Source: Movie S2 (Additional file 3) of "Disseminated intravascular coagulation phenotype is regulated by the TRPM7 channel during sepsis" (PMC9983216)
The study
The authors ask whether the TRPM7 ion channel in endothelial cells, the cells lining blood vessels, has a role in blood cell adhesion and coagulation during endotoxemia. They use cultured cells, mice, zebrafish, rats and patient samples.

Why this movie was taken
It belongs to a series of retinal recordings from anaesthetised female C57BL/6 mice, made at set times after endotoxin, with or without the TRPM7 inhibitor carvacrol. This mouse received endotoxin (LPS, 3 mg/kg i.p.) without carvacrol and was filmed at 12 h. Single panel, scanning laser ophthalmoscope, close to the optic nerve head. Grey: reflected 638 nm light, showing retinal anatomy, including the optic nerve head, arterioles and venules. Red: Alexa Fluor 647 anti-Ly6G antibody, injected before the endotoxin to label neutrophils. Recordings were about 30 s at 30 frames per second and were noise-filtered; the playback rate of this file is not stated. Field of view about 425 to 575 µm; no printed clock or scale bar.

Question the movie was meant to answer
How do labelled neutrophils behave in the retinal vessels at this time, and do any stay at the vessel wall for more than 1 s?

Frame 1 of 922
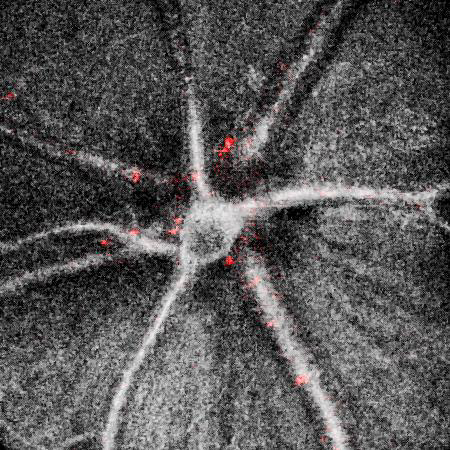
The retinal circulation at the optic nerve head is being filmed 12 h after endotoxin. Here the central retinal artery feeds arterioles that radiate outward, while venules converge to drain the retina. The bright vessels continuous with the disc are probably arterioles; the broader ones that fade near it, such as those to the upper and lower right, are probably venules, though flow direction must confirm this.

Neutrophils normally sweep through such vessels too fast to linger. In other vascular beds, LPS activates endothelium through TLR4, which then displays selectins and ICAM-1; these slow passing neutrophils into rolling, then integrins hold them firmly, mostly in venules. The study asks whether endothelial TRPM7 supports this; this mouse, without carvacrol, shows the uninhibited response.

Anti-Ly6G already marks about ten compact spots, most roughly the size of one neutrophil (10–15 µm), gathered around the disc and along several vessels, notably the lower-right one. A larger patch near the upper-right vessel may be several cells together. The compact shapes suit slow or arrested cells, but one frame cannot separate these from cells caught in passing. The fainter speckle near the disc could be fast or out-of-focus cells, or noise. Persistence beyond 1 s, about 30 recorded frames, is the test.

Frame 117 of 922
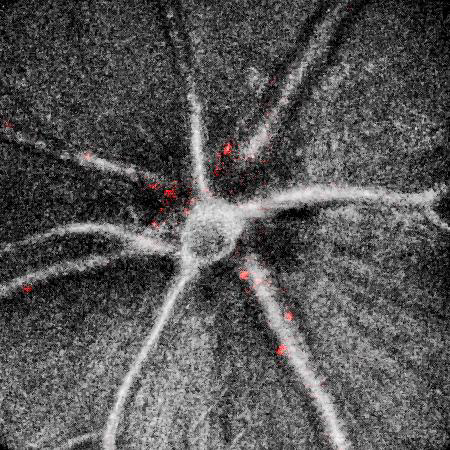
Neutrophils are rolling slowly along the retinal vessel walls, and one is caught out of the passing blood. If the 922 frames span the stated 30 s, this interval is about 3.8 s. Along the lower-right vessel, two labelled cells creep toward the disc at roughly 11 and 16 µm/s, far slower than free-flowing blood, and their inward travel supports calling this a venule. On the opposite wall a third cell appears at full brightness within about 0.1 s, right after a faint streak there. It rolls inward for about 1 s, then nearly stops, at about 3 µm/s, for the last 1.3 s or so, passing the 1 s test. So sudden a start fits capture from fast flow better than drift into focus. In the upper-left vessel, also apparently draining inward, two cells slow near the disc and barely shift for about 2 s.

The upper-right patch resolves into at least two cells: one creeps only about 10 µm while the other edges toward the disc and dims. The cell at the disc's lower edge holds for about 1 s, creeps on, then fades, perhaps leaving the focal plane.

In other mice, leukocytes rolled along retinal veins but not arteries after LPS, and none rolled without it (PMC2569143). The pattern fits selectin-mediated rolling with slower, integrin-assisted braking, although neither molecule is labelled.

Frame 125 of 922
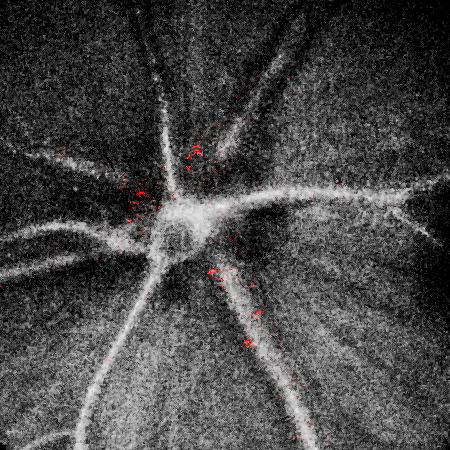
The neutrophils in the lower-right venule stay with its wall, as expected for slow rolling or adhesion. The disc, vessels and labelled cells all shift together, so this is eye movement, probably breathing, not cell travel. Relative to the vessel, the two upper cells keep almost the same places and the lowest may creep a few micrometres toward the disc. At about 0.27 s, if the 922 frames span 30 s, this interval cannot separate a stopped cell from one rolling at 10-15 µm/s, but it does exclude free flow.

The brighter cell beside the upper-right vessel and one by the upper-left vessel also hold their places, extending their earlier stays. Their striped, broken outlines come from line scanning during the motion, not from cells fragmenting. A neighbouring upper-left cell fades, but detachment cannot be told from the dimmer signal. The neutrophil along the lower-left vessel is carried to the field edge by the same shift, so its loss from view says nothing about release.

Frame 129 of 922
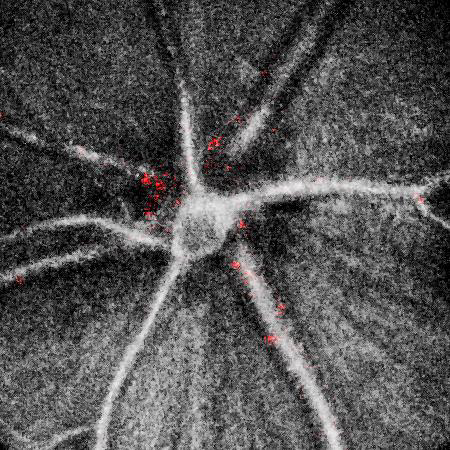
The adherent neutrophils hold their sites on the vessel wall. This step lasts only about 0.13 s, but it settles two doubts from the previous note. The eye swings back, and the three cells in the lower-right venule travel with the disc and vessel, with no movement along the wall larger than the measurement error. The lower-left neutrophil reappears at its earlier place beside its vessel, so it had left the field and not the wall.

Next to the upper-left vessel, the neutrophil that had dimmed is bright again at much the same site, close to its steady neighbours. Its fading is therefore better explained by eye movement or focus than by detachment. This cluster and the upper-right cell suggest firm adhesion, or very slow rolling, near where the veins converge.

Anti-Ly6G signal also appears at the disc margin and at the right-hand arteriole's fork. These may be passing cells, cells coming into focus or noise; neither has yet been followed for 1 s.

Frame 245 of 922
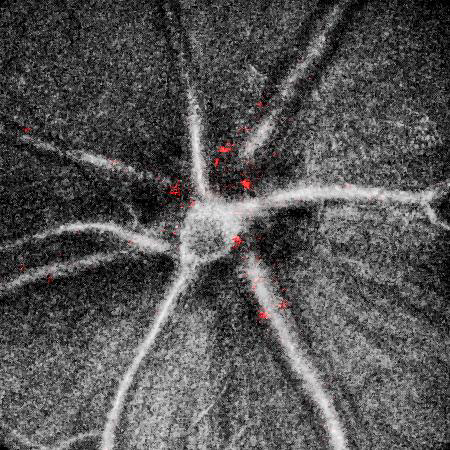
Neutrophils are rolling down the venules toward the disc, where retinal blood drains, and another is caught from the stream. If 922 frames span 30 s, this interval is about 3.8 s. Corrected for eye drift, two lower-right neutrophils advance at about 9-10 µm/s, one reaching the disc margin, while their neighbour on the opposite wall manages only about 3 µm/s. Such unequal, persistent creeping suggests selectin bonds repeatedly forming and breaking, with different braking for each cell. The earlier near-stop in this venule was therefore temporary, not lasting arrest.

The lower-left neutrophil also creeps inward and another follows it, suggesting that their vessel is a venule. On the upper-right venule's right wall a labelled cell covers about 50 µm in under 0.1 s, then brakes at once to tens and soon about 6 µm/s: a free-flowing neutrophil seemingly captured in view. Beside that venule's other wall, labelled signal stays within about 1 µm throughout, the best candidate for firm adhesion, although one cell could have replaced another; a neighbour creeps away from it toward the disc.

In the upper-left cluster the outer cell closes onto the inner one, which itself moves only about 6 µm in the whole interval, so near-arrest persists there. The signal at the arteriole's fork disappears quickly, so no wall-holding is shown there.

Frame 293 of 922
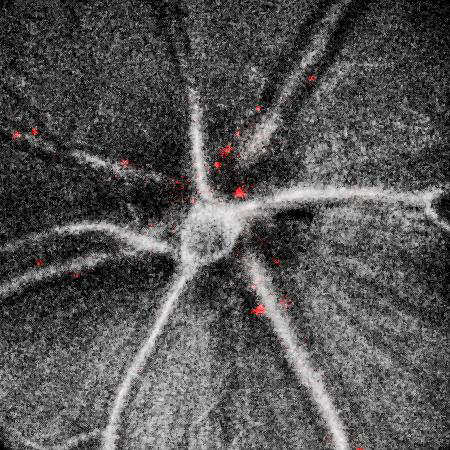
Neutrophils continue to roll toward the disc at very different speeds, while a few hold to the wall. Over about 1.6 s, if 922 frames span 30 s, two cells along the lower-left vessel advance steadily at roughly 13-18 µm/s, firmly supporting a venule there. Upper-left cells creep inward at about 5-8 µm/s as another enters behind them, so drained neutrophils are being replaced from upstream.

Two cells near the upper-right venule's mouth, and one on the far wall of the lower-right venule, move no more than a few micrometres, passing the 1 s test. Their lower-right neighbour inches along at about 5 µm/s. The bright upper-right cell nearest the disc also advances slowly, so its earlier near-stop was not lasting arrest.

The cell at the disc margin fades out, probably carried deeper into the draining vein, though detachment is possible. Local differences in adhesion or shear could explain this mixture; neither is measured here.

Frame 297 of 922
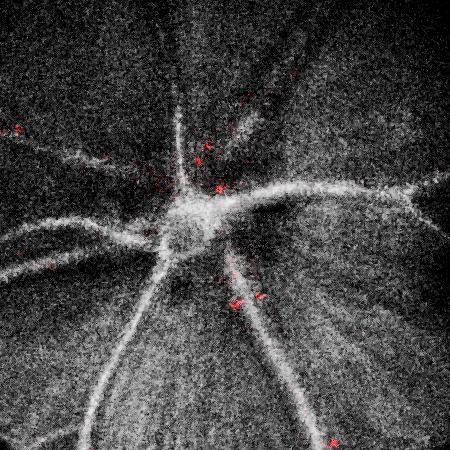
The neutrophils keep their places on the venule walls while the eye moves beneath the scanner. The interval is only about 0.13 s if 922 frames span 30 s, so a cell rolling at 10-15 µm/s would advance under 2 µm, too little to separate from arrest. The three cells near the upper-right venule's mouth and the two facing each other across the lower-right venule all shift together with the disc and nearby vessel, which rules out release into free flow for these five.

Another neutrophil comes fully into view beside the lower-right venule, upstream at the field edge. The shift brought it in, but it shows that more cells lie along this vessel, probably to follow the others toward the disc.

The neutrophils by the lower-left vessel, in mid upper-left vessel and farther up the upper-right venule dim. Because the upper vessels fade too, focus or illumination explains much of this better than detachment. A faint cell near the lower-right venule's mouth is lost, and its fate is unclear.

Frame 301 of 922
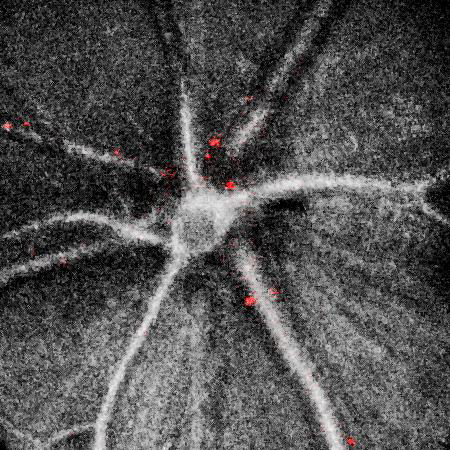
The neutrophils stay with the venule walls; none is seen breaking away into free flow. If 922 frames span 30 s, only about 0.13 s passes, too short to tell arrest from slow rolling. The three cells near the upper-right venule's mouth and the facing pair across the lower-right venule shift with the disc and vessels, keeping their wall positions within a few micrometres. The upstream lower-right cell also stays beside its vessel, so it too is not in free flow.

The mid-upper-left neutrophil regains signal as its vessel sharpens, while two cells farther upstream dim briefly and then return beside the wall. This strengthens the focus or illumination explanation and argues against detachment. The lower-left cells remain faint but in place. Near the lower-right venule's mouth, a weak signal persists briefly and then disappears; it could be a cell leaving focus, a passing cell or noise, so it is not evidence of release.

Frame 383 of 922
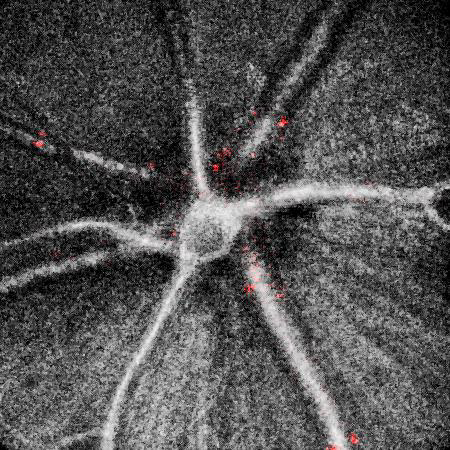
Neutrophils roll down the venules in a stop-and-go way, and one lets go of the wall and is caught again downstream. If 922 frames span 30 s, this interval is about 2.7 s. On the upper-right venule's right wall, a cell creeping far upstream leaps about 28 µm in under 0.1 s, at several hundred µm/s, and immediately resumes creeping at about 9 µm/s. The upstream site empties as the downstream one fills, with a smear in between, so this is probably one cell whose bonds failed and then re-formed. Such a skip shows how weakly some of these cells are held.

Corrected for eye drift, the inner lower-right neutrophil holds for over a second, then resumes at about 15 µm/s. The cell facing it shifts only a few micrometres, so blood flow alone does not set the pace; bond strength, local shear or both could differ.

Recruitment continues from upstream, as another neutrophil enters at the lower-right field edge. In the upper-left venule, a trailing cell at about 10 µm/s draws level with a slower one, about 3-4 µm/s, on the opposite wall.

Two cells near the upper-right venule's mouth keep their sites within about 5 µm, well beyond 1 s, consistent with firm adhesion or very slow rolling. The brighter neutrophil nearer the disc reaches its margin and fades, probably draining deeper.

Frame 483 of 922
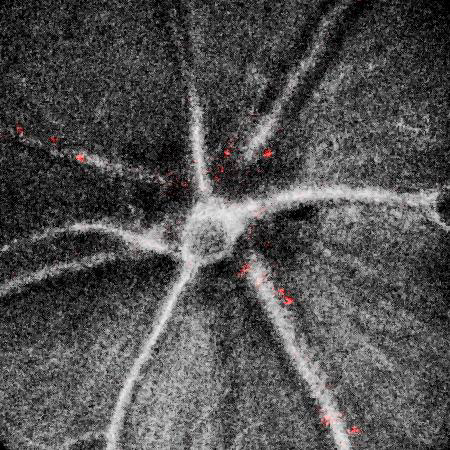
A neutrophil newly caught in the lower-right venule now queues behind a nearly arrested one. The leader creeps only about 5 µm in 3.3 s, if 922 frames span 30 s, well past the 1 s test. Midway through, another neutrophil appears at full brightness upstream on the same wall, probably captured from faster flow. It rolls in at about 18 µm/s and ends roughly one cell length behind. The flow evidently still carries cells along this wall, so the leader probably holds through stronger bonds. Capture by the adherent neutrophil itself is known elsewhere, but contact is not resolved here.

Across the venule a cell creeps inward at about 8 µm/s, and farther upstream a facing pair differs, roughly 11 against 3 µm/s. In the upper-left venule the faster cell, at about 14 µm/s, passes the slower one, at about 3 µm/s, on the opposite wall, and another neutrophil enters, so supply continues.

The upper-right cell keeps its roughly 10 µm/s. Of the two signals nearer the disc, the outer keeps its site while the inner moves about 8 µm and pauses again. Two lower-left cells roll inward at about 10 and 7 µm/s and dim only as the eye begins to move, which is no sign of release.

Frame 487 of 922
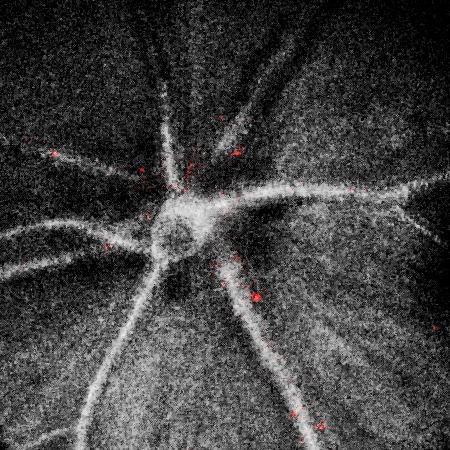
The neutrophils stay along the venule walls as the eye moves, and none visibly breaks into free flow. If 922 frames span 30 s, only about 0.13 s passes, so rolling at 10-15 µm/s would cover less than 2 µm, too little to tell from arrest. The upper-right cell, the bright lower-right cell and the facing pair upstream shift with the disc and vessels, keeping their wall positions within a few micrometres.

The queue now looks less certain: the bright cell persists at the trailing site, but its leader's separate signal has faded to scattered specks. The leader could have lost focus or detached, or the last pair of spots could have been one cell split by line scanning. The cell across the venule and those left of the upper-right mouth also dim, as does much of the upper retina, making a focus or illumination effect likely. The outermost upper-left site leaves the field, so absence there does not mean release.

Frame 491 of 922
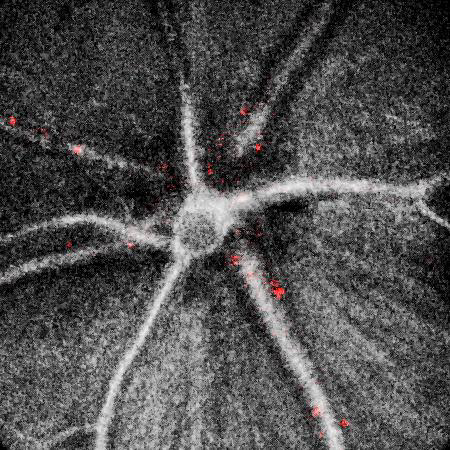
The neutrophils hold their places on the venule walls, and the queue in the lower-right venule is still there. Beside the bright trailing cell, the leader's signal returns about one cell length ahead, at its earlier site. This corrects the previous note's doubt: its fading came from eye movement or focus, so neither detachment nor a single cell split by scanning explains it well. The leader is therefore still nearly arrested, though contact between the two cells is still unresolved.

The neutrophil across that venule also regains signal, while the upstream facing pair, the upper-right cell and the inner lower-left cell shift with the disc to within a few micrometres. At about 0.13 s, if 922 frames span 30 s, slow rolling cannot be told from arrest. The outermost upper-left cell returns with its vessel, so it had not been released.

Farther upstream beside the lower-left venule, the second neutrophil there also brightens again at the site where it had dimmed, so it is an established rolling cell and not a new arrival.

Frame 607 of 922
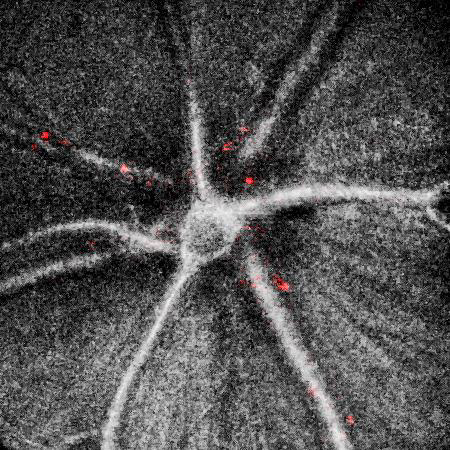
The rolling neutrophils keep draining toward the disc, and each one is braked differently. If 922 frames span 30 s, this interval is about 3.8 s. The queued pair in the lower-right venule creeps inward together at about 2-3 µm/s. The leader is therefore rolling very slowly, not permanently arrested. Its follower has slowed from about 18 µm/s, so bond strength, local shear or contact between the two cells could be limiting it.

Farther upstream the facing pair still differs, at roughly 8 against 2-3 µm/s. The upper-right cell averages about 10 µm/s, but unevenly: it slows, spurts some 15 µm at nearly 30 µm/s, then slows again, as if several bonds failed together. Left of that venule's mouth, the outer neutrophil stays within several micrometres throughout, now the best candidate for firm adhesion; its upstream neighbour creeps closer. The inner signal there holds for over 2 s and then disappears, through release or loss of focus.

In the upper-left venule the leading cell pulls ahead at about 13 µm/s, while a faster trailing cell closes on a slow one and another enters behind. A faint neutrophil appears on the lower wall nearer the disc and creeps at only about 2 µm/s, nearly arrested. The outer lower-left neutrophil keeps rolling inward. The cell at the lower-right mouth fades, fate unclear.

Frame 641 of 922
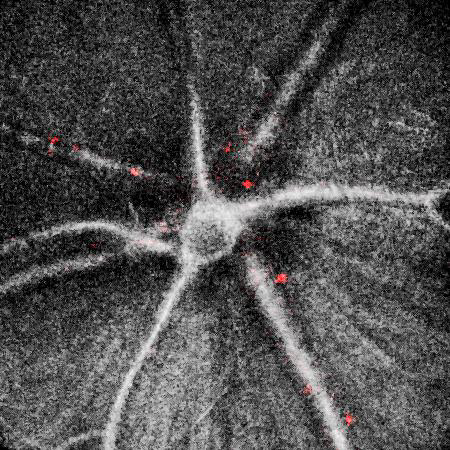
A queued neutrophil in the lower-right venule catches its slower leader, while one beside the upper-right venule brakes nearly to a stop. If 922 frames span 30 s, this interval is about 1.1 s. The follower speeds up to about 11 µm/s, while the leader hardly advances, until the two form one compact signal. They may touch or only overlap in this view, and the dimmer leader is hidden in the brighter cell's signal. Being behind another cell thus did not hold the follower back for long.

The upper-right cell had been advancing at about 10 µm/s but now moves at only 3-4 µm/s, just passing the 1 s test for staying at the wall. Stronger bonds or lower local shear could explain this; lasting arrest remains unproven. The two cells to its left also hold their sites, though the upstream one dims.

Three upper-left cells advance together at roughly 8-9 µm/s, so flow still drives rolling elsewhere. Upstream in the lower-right venule, the facing pair remains unequal, at roughly 6 against 3 µm/s. The weak signal on the wall across from the merged pair fades, fate unclear.

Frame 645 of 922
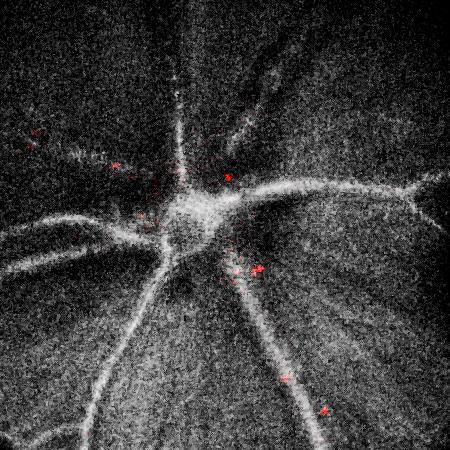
The neutrophils keep their hold on the venule walls, and none visibly breaks into free flow. If 922 frames span 30 s, only about 0.13 s passes, too short to tell rolling from arrest. The eye moves, and the braked upper-right cell, the bright lower-right signal, the unequal pair upstream of it and the leading upper-left cell all shift with nearby vessels to within several micrometres.

The two neutrophils left of the upper-right venule's mouth fade to near nothing, including the best candidate for firm adhesion. The upper vessels dim over the same moments, as do the trailing upper-left cells, so lost focus or illumination explains this better than detachment; return at the same site would confirm it.

The queued pair's signal lengthens slightly, but motion during line scanning could do this to one cell, so whether it is one neutrophil or two stays open. Weak specks reappear on the wall across from it, perhaps the cell that had faded.

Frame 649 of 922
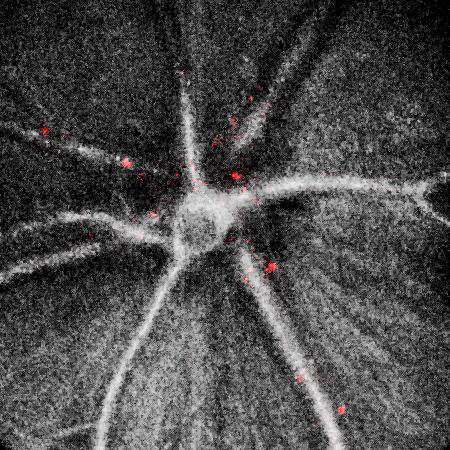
The neutrophils remain on the venule walls, and the fading just before this now looks like lost focus or illumination, not release. Within about 0.13 s, if 922 frames span 30 s, weak anti-Ly6G signal returns at about the sites of both cells left of the upper-right venule's mouth as that vessel brightens. This keeps the firm-adhesion candidate alive, although the signal is still faint and broken. A weaker speck farther upstream could be another neutrophil or noise.

The trailing upper-left cell and one at the disc's left margin also sharpen, so neither had been swept away. The braked upper-right cell and the unequal pair upstream in the lower-right venule shift with the eye to within several micrometres, too little to tell arrest from rolling.

The queued signal is compact again, so its lengthening probably came from scanning during motion; one neutrophil or two closely overlapping ones would both fit. The specks across from it persist weakly.

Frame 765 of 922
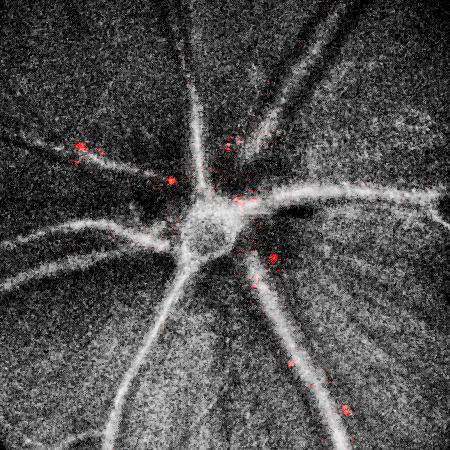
Neutrophils overtake slower neighbours as they creep toward the disc, so braking belongs to each cell and not only to its stretch of vessel. If 922 frames span 30 s, this interval is about 3.8 s. In the lower-right venule, the merged signal separates into a bright and a dim spot about one cell length apart, but now the bright one lies nearer the disc. Two neutrophils therefore fit better than one, and the brighter follower has probably passed its leader, moving at about 5 µm/s; a queue does not lock these cells together. Upstream, the unequal pair keeps its roughly 8 against 2 µm/s.

In the upper-left venule the leader rolls at about 11 µm/s past the faint, nearly stationary cell on the lower wall, which creeps at under 2 µm/s. A cluster forms behind the leader. The cell at the disc's left margin fades, fate unclear.

The upper-right cell, almost stopped before, moves inward at about 5 µm/s, then spreads and dims at the disc margin. Its halt was therefore temporary, and it probably follows the vein deeper, though detachment is possible. Signals left of that venule's mouth return at their sites, confirming that their fading was not release. The inner cell stays within several micrometres throughout, the strongest firm-adhesion candidate, while its upstream neighbour closes in.

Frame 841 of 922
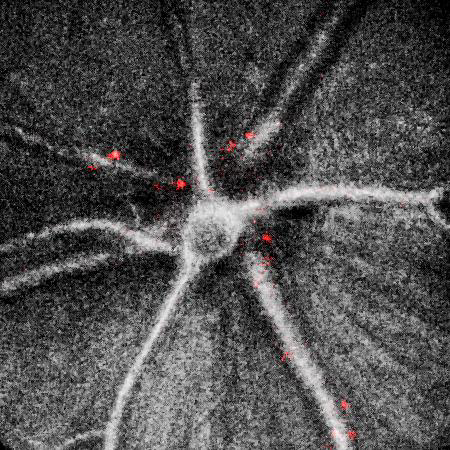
Braking along the retinal venules is redistributed: some rolling neutrophils slow while others speed up. If 922 frames span 30 s, this interval is about 2.5 s. The upper-left leader drops from about 11 to 3-4 µm/s on nearing the disc, while the faint cell on the lower wall still hardly moves. Behind them, a bright neutrophil rolls at about 14 µm/s into a slower one (about 5 µm/s) until their signals merge. They may touch or merely overlap in this view.

In the lower-right venule, the bright cell speeds up to about 10 µm/s and leaves its dimmer, slower companion some 20 µm behind, so the two were never firmly joined. Changing bonds or shear could set the difference. Upstream, the facing pair remains slow, at roughly 5 against 3 µm/s, and another neutrophil appears behind it.

The inner cell left of the upper-right venule's mouth still barely moves, strengthening the case for firm adhesion. A new neutrophil appears abruptly upstream on the same wall, then slows as it rolls inward, averaging about 19 µm/s, suggesting capture from flow. The disc-margin cell fades, fate unclear.

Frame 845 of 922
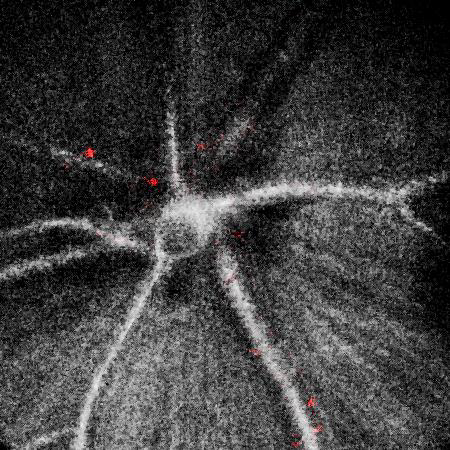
The neutrophils keep their hold on the venule walls while the eye moves, and none is seen breaking into free flow. If 922 frames span 30 s, only about 0.13 s passes, too short to tell slow rolling from arrest. The upper-left leader, the bright cell behind it and the unequal pair upstream in the lower-right venule shift with nearby vessels to within several micrometres.

The merged upper-left signal stays compact and does not separate, so two touching cells, two overlapping ones or the loss of one from focus remain possible.

The inner cell left of the upper-right venule's mouth keeps its site, but its upstream neighbour nearly vanishes as that vessel dims, making focus or illumination likelier than detachment. The lower-right cell nearest the disc dims too, and the fainter companion behind it drops out of view over the same moments, probably for the same reason. At the lower-right field edge, another labelled spot comes more fully into view on the wall opposite the newest arrival, probably a further neutrophil upstream.

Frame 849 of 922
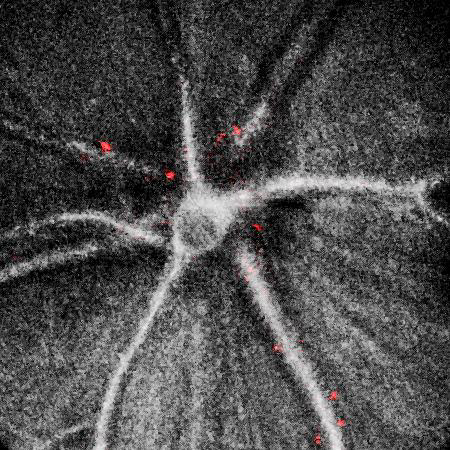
The neutrophils stay with the venule walls, and the dimming in the previous note proves to be focus or illumination, not detachment. Left of the upper-right venule's mouth, the inner cell keeps its site, and its upstream neighbour regains anti-Ly6G signal beside it as that vessel sharpens. The lower-right cell nearest the disc also brightens in place; the dim companion behind it flickers at its earlier site, so it too was probably never released.

The upper-left leader, the merged bright signal behind it and the unequal pair in the lower-right venule shift with nearby vessels to within several micrometres. At about 0.13 s, if 922 frames span 30 s, this excludes free flow but cannot separate arrest from slow rolling. A fainter spot on the wall opposite the merged signal persists too, probably another neutrophil. The spot at the lower-right field edge is now wholly in view and keeps its place opposite the newest arrival, strengthening its reading as a wall-associated neutrophil.

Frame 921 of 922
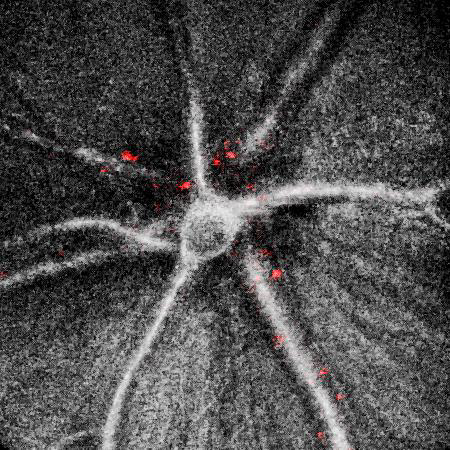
Neutrophils still roll, pause and move on, while fresh ones are caught from the blood. If 922 frames span 30 s, this last interval is about 2.3 s. Left of the upper-right venule's mouth, the inner cell keeps its site while its upstream neighbour creeps up to it at about 10 µm/s. In the last 0.4 s a streak appears just upstream and, at the next sampled moment, a new signal stands 15-20 µm closer to the disc. The inner site does not lose brightness, so this is more likely a neutrophil captured from fast flow than the held cell moving off, although the crowding leaves identities uncertain.

In the lower-right venule, a neutrophil averaging nearly 30 µm/s overtakes a slower one (about 3 µm/s) on the same wall and draws away. A bright neutrophil appears abruptly near that mouth and then creeps, as another does on the upper-right venule's right wall; both fit capture better than slow entry into focus. The cell at the disc margin fades.

The upper-left leader stays at 3-4 µm/s, and the faint cell on the lower wall hardly moves. The merged signal behind them lengthens persistently, favouring two cells. A lower-left cell rolls at about 17 µm/s.

Wall retention beyond 1 s is therefore clear, but TRPM7's role requires the carvacrol comparison.

